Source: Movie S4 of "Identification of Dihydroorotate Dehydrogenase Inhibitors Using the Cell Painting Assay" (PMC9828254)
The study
The authors look for compounds that interfere with pyrimidine synthesis by comparing cell morphology profiles, then test compounds in growth and enzyme assays. Brequinar is a known inhibitor of DHODH, a mitochondrial enzyme of de novo pyrimidine synthesis. Uridine is a pyrimidine nucleoside that cells can take up from the medium.

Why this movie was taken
It belongs to a set of growth movies of human HCT116 cells with DMSO or brequinar, each with or without uridine. Here cells, seeded the day before, receive 1 µM brequinar plus 100 µM uridine. One panel, grey label-free images from an IncuCyte live-cell imager; no fluorescent marker. Growth is measured as confluence. The clock runs from day 0, 0:00 (treatment start per the methods) to day 3, 1:00; the methods state imaging every 2 h for 96 h. Scale bar 300 µm; field 1.70 x 1.27 mm.

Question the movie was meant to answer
How do cell number, coverage and appearance change over about three days under this treatment?

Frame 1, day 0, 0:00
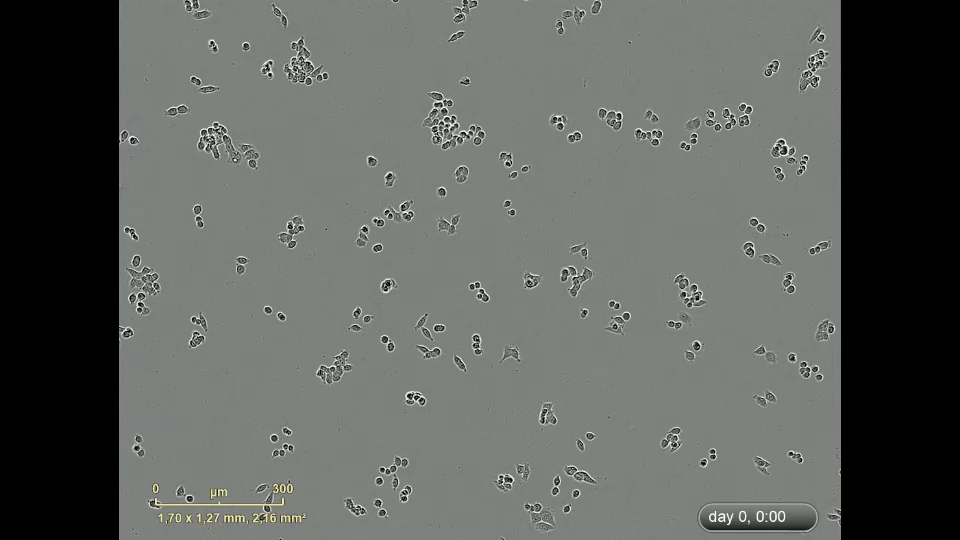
HCT116 cells are human colon carcinoma cells that attach to plastic, spread, divide roughly once every 18 to 24 hours in good medium (known from other work) and build cohesive epithelial islands. Each division requires a large supply of pyrimidine nucleotides for DNA, RNA, and the UDP-sugars and CDP-lipids used in glycosylation and membrane synthesis. Cells make UMP de novo, with DHODH in the inner mitochondrial membrane oxidising dihydroorotate to orotate and passing electrons to ubiquinone, or salvage it by importing uridine and phosphorylating it with uridine-cytidine kinase. Brequinar blocks the first route; the added uridine should feed the second, downstream of the block, and in other cultures micromolar uridine reverses brequinar's growth inhibition (PMC1977736). If this treatment assignment is right, the movie asks whether salvage alone can sustain growth.

At time zero the population is sparse, covering about a tenth of the surface, so space does not yet limit growth. Many cells are still compact and rounded, singly, in pairs or in small clusters, while a minority have flattened into spindle or polygonal shapes. That probably reflects incomplete spreading after seeding, perhaps with disturbance from handling; it is too early to be nucleotide depletion. Some pairs may be recent daughters, but one frame cannot separate them from cells that settled together.

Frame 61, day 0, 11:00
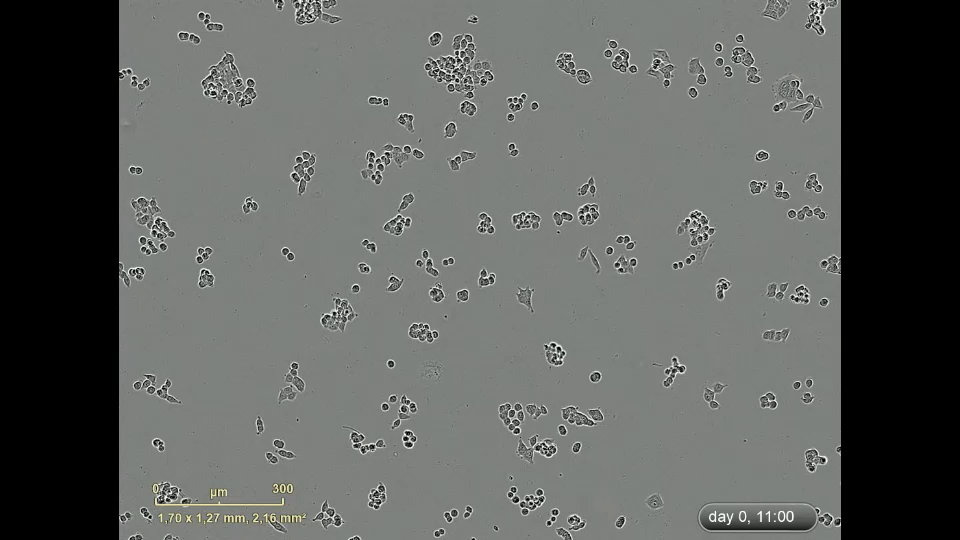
The cells keep dividing in the first 11 hours of treatment, and their daughters mostly stay together, so growth takes the form of small colonies filling out. Near the large upper colonies, one isolated cell becomes a pair by about 7 h and a short row by 11 h, and a group of about five cells becomes roughly eight. Some gain also comes from neighbours moving together, and the field shifts early on, so whole-field counts are not directly comparable.

Coverage rises only modestly and most of the surface stays free. These divisions do not yet prove uridine rescue: cells already in late S or G2 at drug addition could probably finish one division on existing nucleotides. The real test is whether later cycles follow.

I earlier blamed the rounded shapes on incomplete spreading, but most cells are still compact at 11 h while a few flatten and retract again. Weak spreading is therefore probably more lasting here, whether from the culture conditions or the treatment.

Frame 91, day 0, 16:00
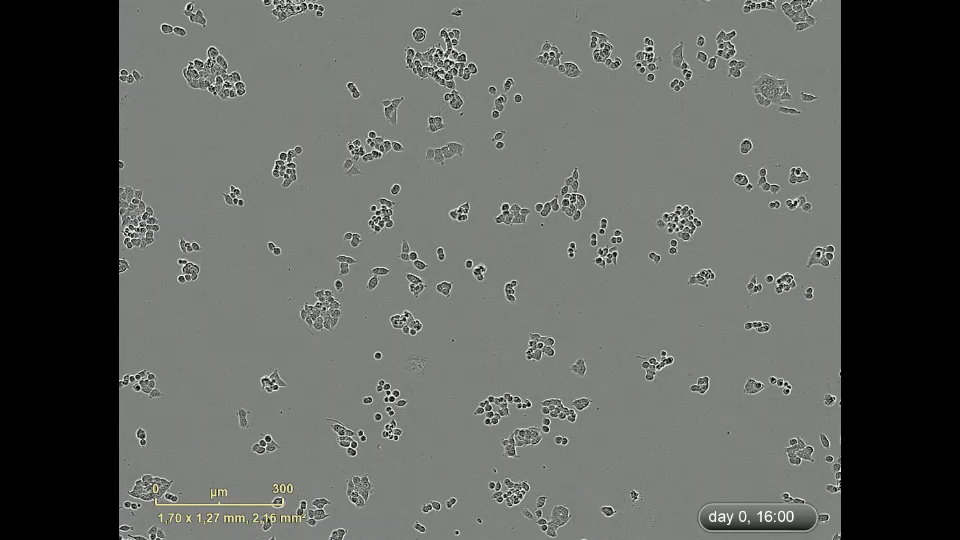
The colonies now reorganise more clearly than they multiply: cells crawl, retract and join neighbours. In mid-field, a small pointed group merges with the rounded cluster beneath it by about 13 h, and a neighbouring trio reaches them by 16 h. Cell–cell adhesion, probably through E-cadherin, would hold such contacts, so colonies can enlarge without division.

Shape remains reversible. Two spindle-shaped cells retract into a compact pair, while several small colonies flatten at their edges, probably by renewed actin-driven spreading. One broad, flat patch near the centre becomes about four rounded cells between 13 and 14 h. One cell could not complete two cycles that fast, so the patch was probably several flattened cells whose borders were hard to see. Some of the gain I earlier credited to division may have the same origin.

Coverage increases slightly, and some isolated pairs stay pairs throughout. There is no widespread cell loss, but five hours is too short to show whether uridine salvage sustains cycling.

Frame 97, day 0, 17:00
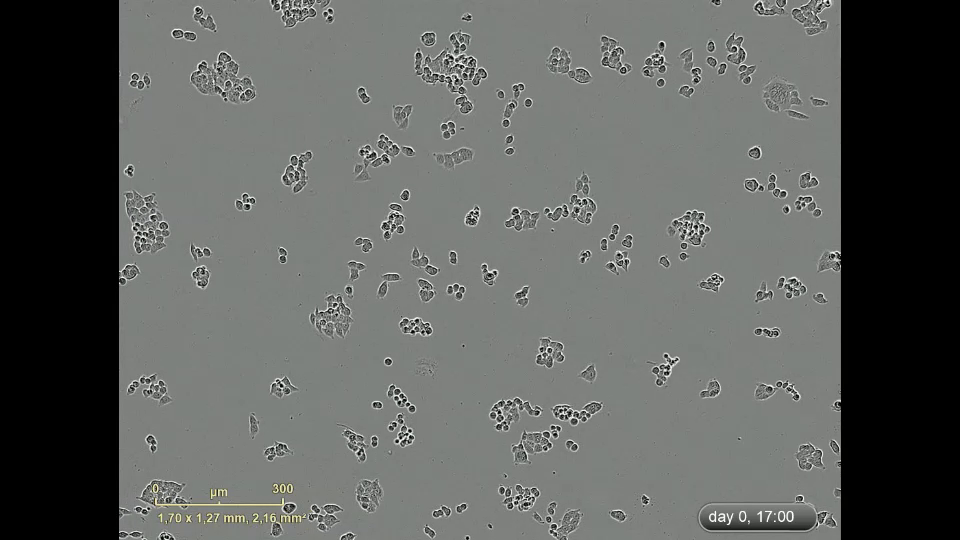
The cells mainly change how tightly they grip the plastic and each other, with little net growth in this hour. In mid-field, a flat island of about four cells below the large upper colony contracts into about four separate round cells. A second compact island, whose borders were hard to see, opens into four or five. All members round up together and the first group's number barely changes, so this is probably actomyosin contraction with loosened adhesion rather than mitotic rounding, though a division in the second group cannot be excluded. This supports the earlier reading that flat patches hide several cells.

Other groups do the opposite: a pointed group nearby broadens into a flat sheet, and a lower cluster spreads. A lone round cell also reaches its neighbouring cluster. Spreading is therefore still possible and is not failing across the population. Coverage and the number of colonies look about the same, so one hour adds nothing about rescue; the common displacement of all colonies is a stage shift, not migration.

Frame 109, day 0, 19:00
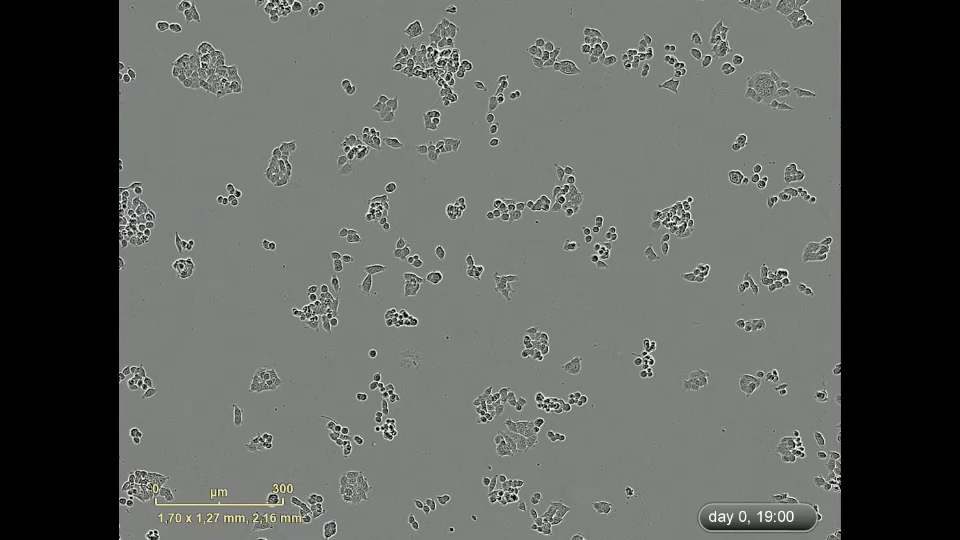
The islands cycle between loose and tightly joined states, and over these two hours more of them gain adhesion than lose it. The four cells below the large upper colony that had rounded up now form one angular island, so their contraction was reversible rather than the start of detachment or death. Another round quartet in mid-field draws together by 18 h and shares a single outline by 19 h, while several larger colonies flatten into smoother sheets. Stronger cadherin contacts and renewed actin-driven spreading probably underlie this. Other colonies round up meanwhile, so my "lasting" weak spreading is better described as fluctuating.

One isolated round cell near the upper colony becomes two small round cells between 18 and 19 h, probably a mitosis. A nearby pair does the reverse, merging into one outline, so hidden borders remain an alternative. Coverage hardly changes and no widespread loss appears; one probable division cannot establish uridine rescue.

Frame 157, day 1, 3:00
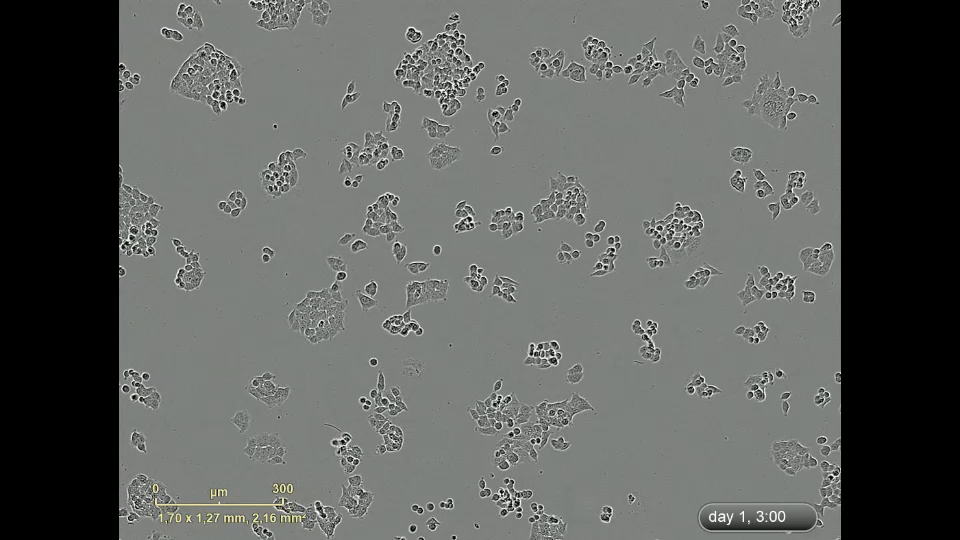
The colonies are now consolidating into wider sheets, and coverage rises more clearly than before, probably through spreading, joining and division together. The loose colony of rounded cells left of mid-field flattens by about 23 h and then broadens into a smooth island with few visible borders. Nearby, a small island touches a neighbouring cell by about 20 h, and by day 1, 1:00 they form one angular sheet. Cadherin contacts and actin-driven edge spreading probably underlie both changes. The mid-field chain breaks up, with its right-hand cells drawn into the adjoining colony.

Division probably contributes too: the isolated round quartet on the left now shows about five or six cells, and the large upper colony widens and fills its gaps. Hidden borders make counts uncertain. Growth past 24 h is compatible with uridine salvage, but brequinar without uridine is the needed comparison. A lone cell below mid-field stays single; it came to rest there by 3 h and has remained a sphere about 14 µm wide that never spreads, so it may be loosely attached, arrested or dead and says little about cycling in the attached cells. Flattening now lasts for hours in several islands, though others still round up.

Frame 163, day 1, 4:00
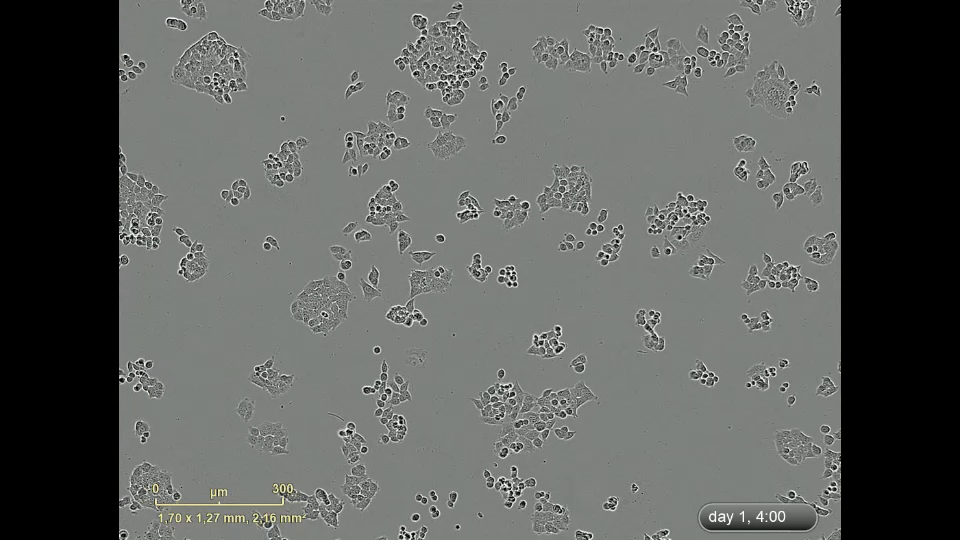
Adhesion and spreading dominate this hour, and no clear rise in cell number can be separated from them. A column of rounded cells below the large upper colony flattens into a small sheet, leaving two cells round, and the rounded cluster in mid-field spreads into a patch with pointed edges. Renewed actin-driven protrusion and tighter cell–cell contacts probably explain both. A neighbouring pointed group does the reverse, its members pulling in their processes to become about ten separate round cells. They round up together, so this is probably contraction rather than synchronous mitosis, and earlier reversals argue against reading it as death.

Two small round cells now sit side by side in the angular sheet below mid-field, where none stood out before. They may be new daughters, since mitotic cells round up within an epithelium, but two sheet members rounding independently would look the same. The nearby lone cell is still single. The colonies survive, but an hour adds little about uridine rescue.

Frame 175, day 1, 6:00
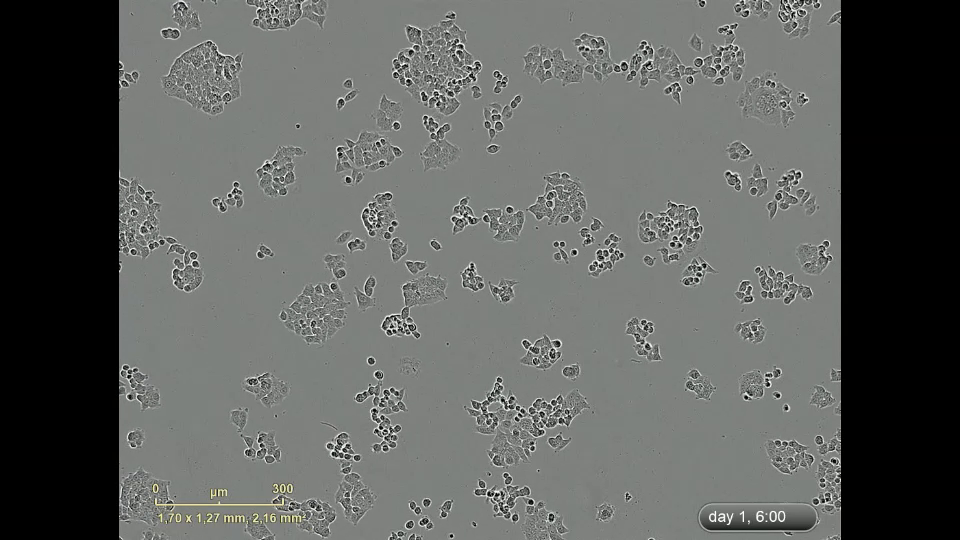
The colonies keep trading cohesion for rounding, and even within one colony neighbouring regions do opposite things. In the large lower-central colony, the upper cells contract into beads and chains around a gap that widens by 6:00, while the lower cells flatten into a smoother sheet. Local actomyosin tension pulling on weakened junctions could open such a gap, whereas signals reaching the whole well would not easily produce opposite responses side by side. The tight rounded cluster just right of mid-field loosens by 5:00 and spreads into a pointed island by 6:00, so rounding remains reversible.

The round cells in the angular sheet flatten back into it by 6:00, which fits either daughters respreading or transient rounding. Above the lower column of cells, two small round cells at 5:00 become one larger outline an hour later, another warning against counting every new pair as a division. The broad island on the left now reveals many separate cells, confirming hidden borders. Coverage changes little, and the nearby lone cell stays single, so rescue remains unresolved.

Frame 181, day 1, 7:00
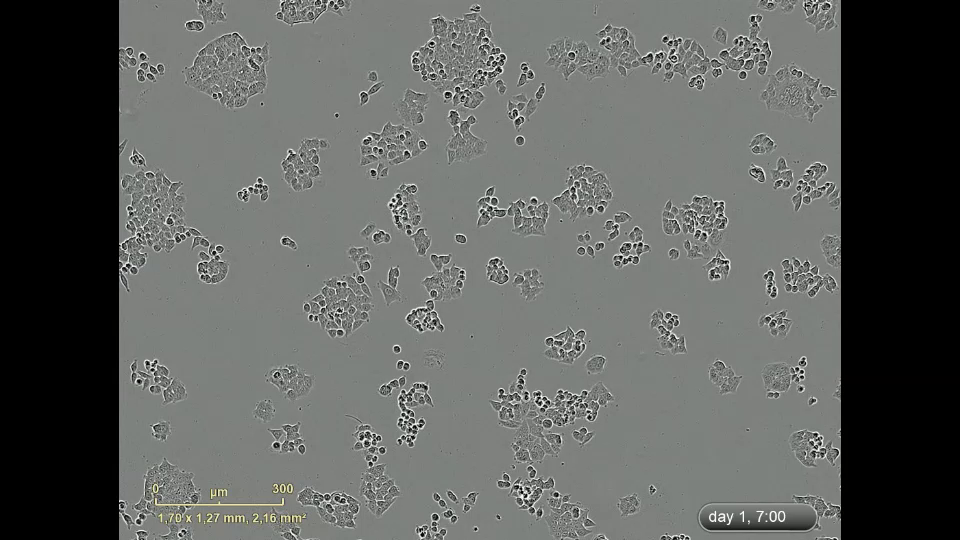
The islands keep exchanging flat, joined states for rounded ones, and one hour brings more rearrangement than growth. The smooth sheet in mid-field contracts unevenly: round cells now stand out along its edge, and it meets the small pointed group above. The pointed island to its right does the opposite, losing its processes and flattening into a broader patch, while the tight cluster between them stays compact. Local differences in actomyosin tension and junction strength probably explain this. Below the large upper colony, the chain of round cells draws together and joins the flat sheet beneath it, so colonies still enlarge by fusion.

Just below the lone cell I have been following, one round neighbour becomes two small round cells, a probable division; the lone cell itself stays single. A spindle cell below the upper colony rounds into a sphere, which could be mitotic entry or simple retraction. Neither event settles uridine rescue, but there is no widespread loss.

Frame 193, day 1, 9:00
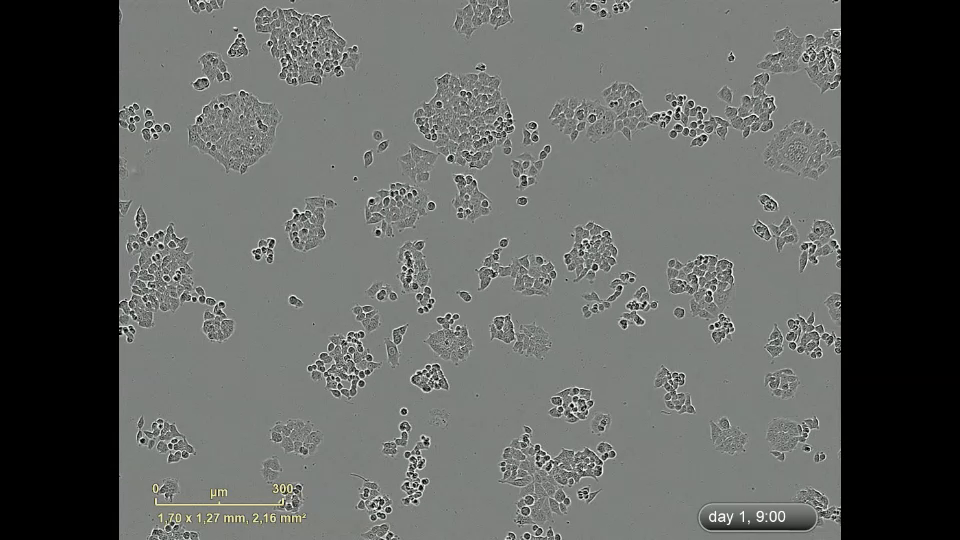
The broad island left of mid-field gives up its flat, joined state: between 7:00 and 9:00 the round outlines in it roughly double, until nearly the whole island is a loose raft of beads. Its cells stay in place and in contact, so this is probably contraction with weakened junctions rather than death, and it is the largest such retraction yet.

The two large upper colonies meanwhile widen slightly while their margins flatten. The central one takes many of its rounded edge cells back into a smoother sheet, so renewed actin-driven spreading probably accounts for most of this, with division possibly adding cells inside. The tight cluster in mid-field, compact until now, begins to spread by 8:01 and meets the flat patch on its right by 9:00, another enlargement by fusion. The small flat island below the column of cells stays spread at 8:01, then becomes about five round cells, while the column above broadens around its beaded centre. Such local contrasts again suggest tension and adhesion rather than toxicity.

An isolated sphere below the central colony, probably the one I suggested might be entering mitosis, is still single, which favours retraction. The lone cell also stays single. The field shift brings in other colonies, so overall coverage cannot be compared, and uridine rescue remains unresolved.

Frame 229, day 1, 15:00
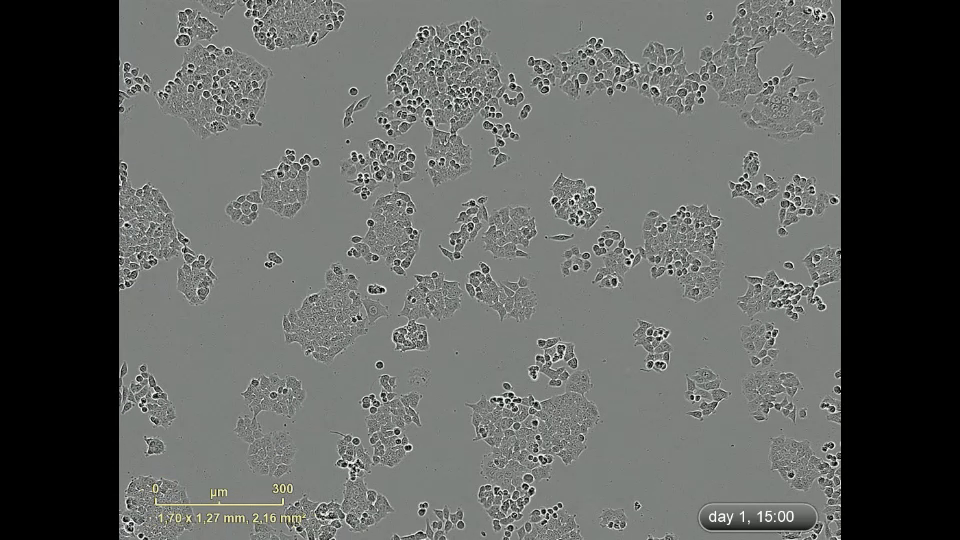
The colonies grow clearly over these six hours, through flattening, fusion and probably division. The beaded column below the central upper colony broadens into a sheet by about 12 h, and the rounded colony below it becomes largely smooth by 15 h. The lower-central colony also fills much of its gap, so that contraction was reversible too. The upper colony joins the small island beneath it through a narrow bridge and takes in the flat patch at its left, probably through spreading edges and new cadherin contacts.

A lone spindle beside the column becomes a round pair by 12 h and a row of four smaller round cells by 13 h, then joins the neighbouring chain. No cell could divide twice that fast, so the spindle probably already held two sisters, which then rounded and divided within an hour of each other; the halving in size makes mitosis likelier than contraction here. Round cells also reappear across both upper colonies by 15 h; some may be mitotic, but so many together again suggest contraction. The isolated sphere elongates and joins a chain undivided, supporting retraction.

Expansion 39 h into treatment without widespread loss is consistent with uridine salvage, though still not proof. The lone cell remains single.

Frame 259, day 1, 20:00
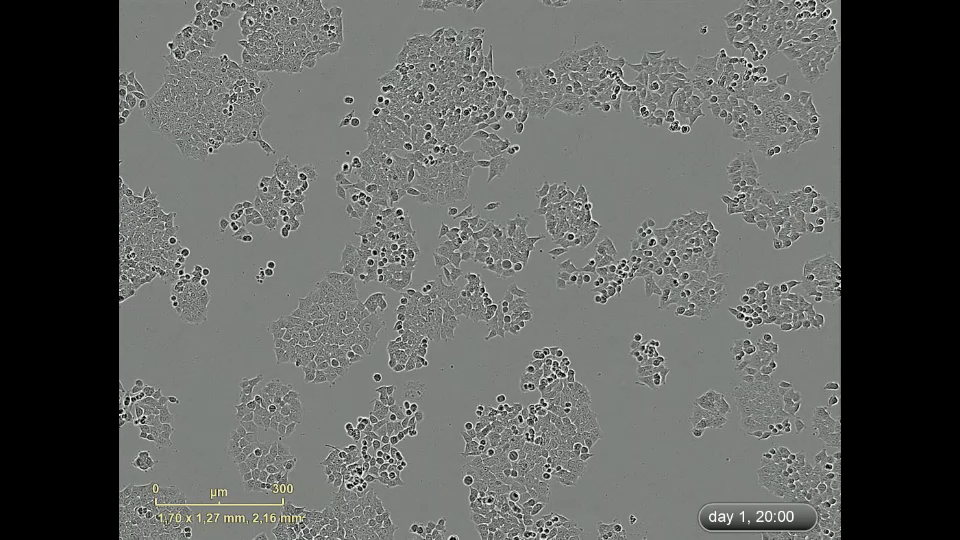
The colonies are fusing into larger epithelial sheets. The narrow bridge beneath the central upper colony widens until that colony, the island below and the flanking rounded cells form one broad mass by 44 h. In mid-field, a chain joins the flat island beside it by about 17 h. Two islands below them merge by about 18 h, then take in the compact cluster underneath by 20:00. Renewed actin-driven spreading and new cadherin contacts probably drive this. A compact bright group beside the large left-central sheet also flattens and meets its edge late in the interval.

Exchange still runs both ways: at least one cell leaves the mid-field chain, rounds and later elongates alone, while the lower column contracts into beads. Scattered large round cells inside otherwise flat sheets look more like mitoses than colony-wide contraction does, but no resulting daughters can be traced. Coverage rises without widespread loss, so growth remains compatible with salvage, although the lone cell stays single.

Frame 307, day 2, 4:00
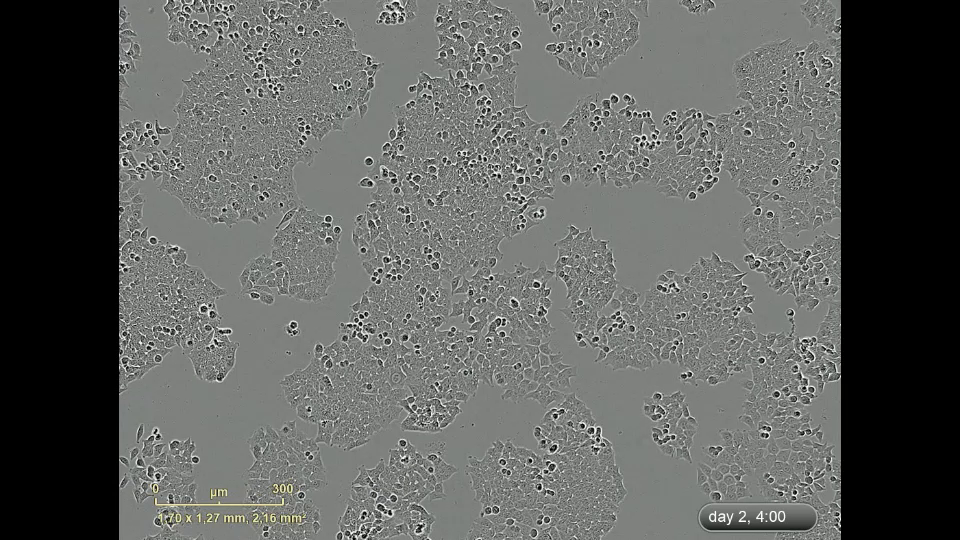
The islands are joining into near-continuous epithelium, and division probably now contributes substantially: coverage rises from about half to about 70% while interior cells stay small and closely packed, whereas spreading alone should enlarge each cell. The two upper-left colonies merge by day 2, 0:00. The central mass takes in the mid-field islands step by step, and by 4:00 little gap remains between them.

On the right, the beaded chain first tightens at day 1, 21:00, then flattens over several hours and links the compact island to the broad one, so its rounding was reversible contraction. The colony above reaches the island beneath it, and a spindle cell bridges the left colony to its flattened neighbour. Cadherin contacts probably stabilise these joins.

A patch of round bodies within the right-hand sheet is probably one multinucleate giant cell. It has been there since about 2 h, when a tight clump opened into a single flat outline about 60 µm across; ordinary cells have since grown around it, while its ten or so central bodies, many with a dark centre like a nucleolus, have stayed together. Vacuoles or engulfed cells remain possible without a nuclear stain. In other work, tumour cell lines contain such giant cells, which stay viable without founding colonies (PMC5923373).

Sustained expansion at 52 h without widespread loss strengthens compatibility with uridine salvage; only brequinar alone can test dependence.

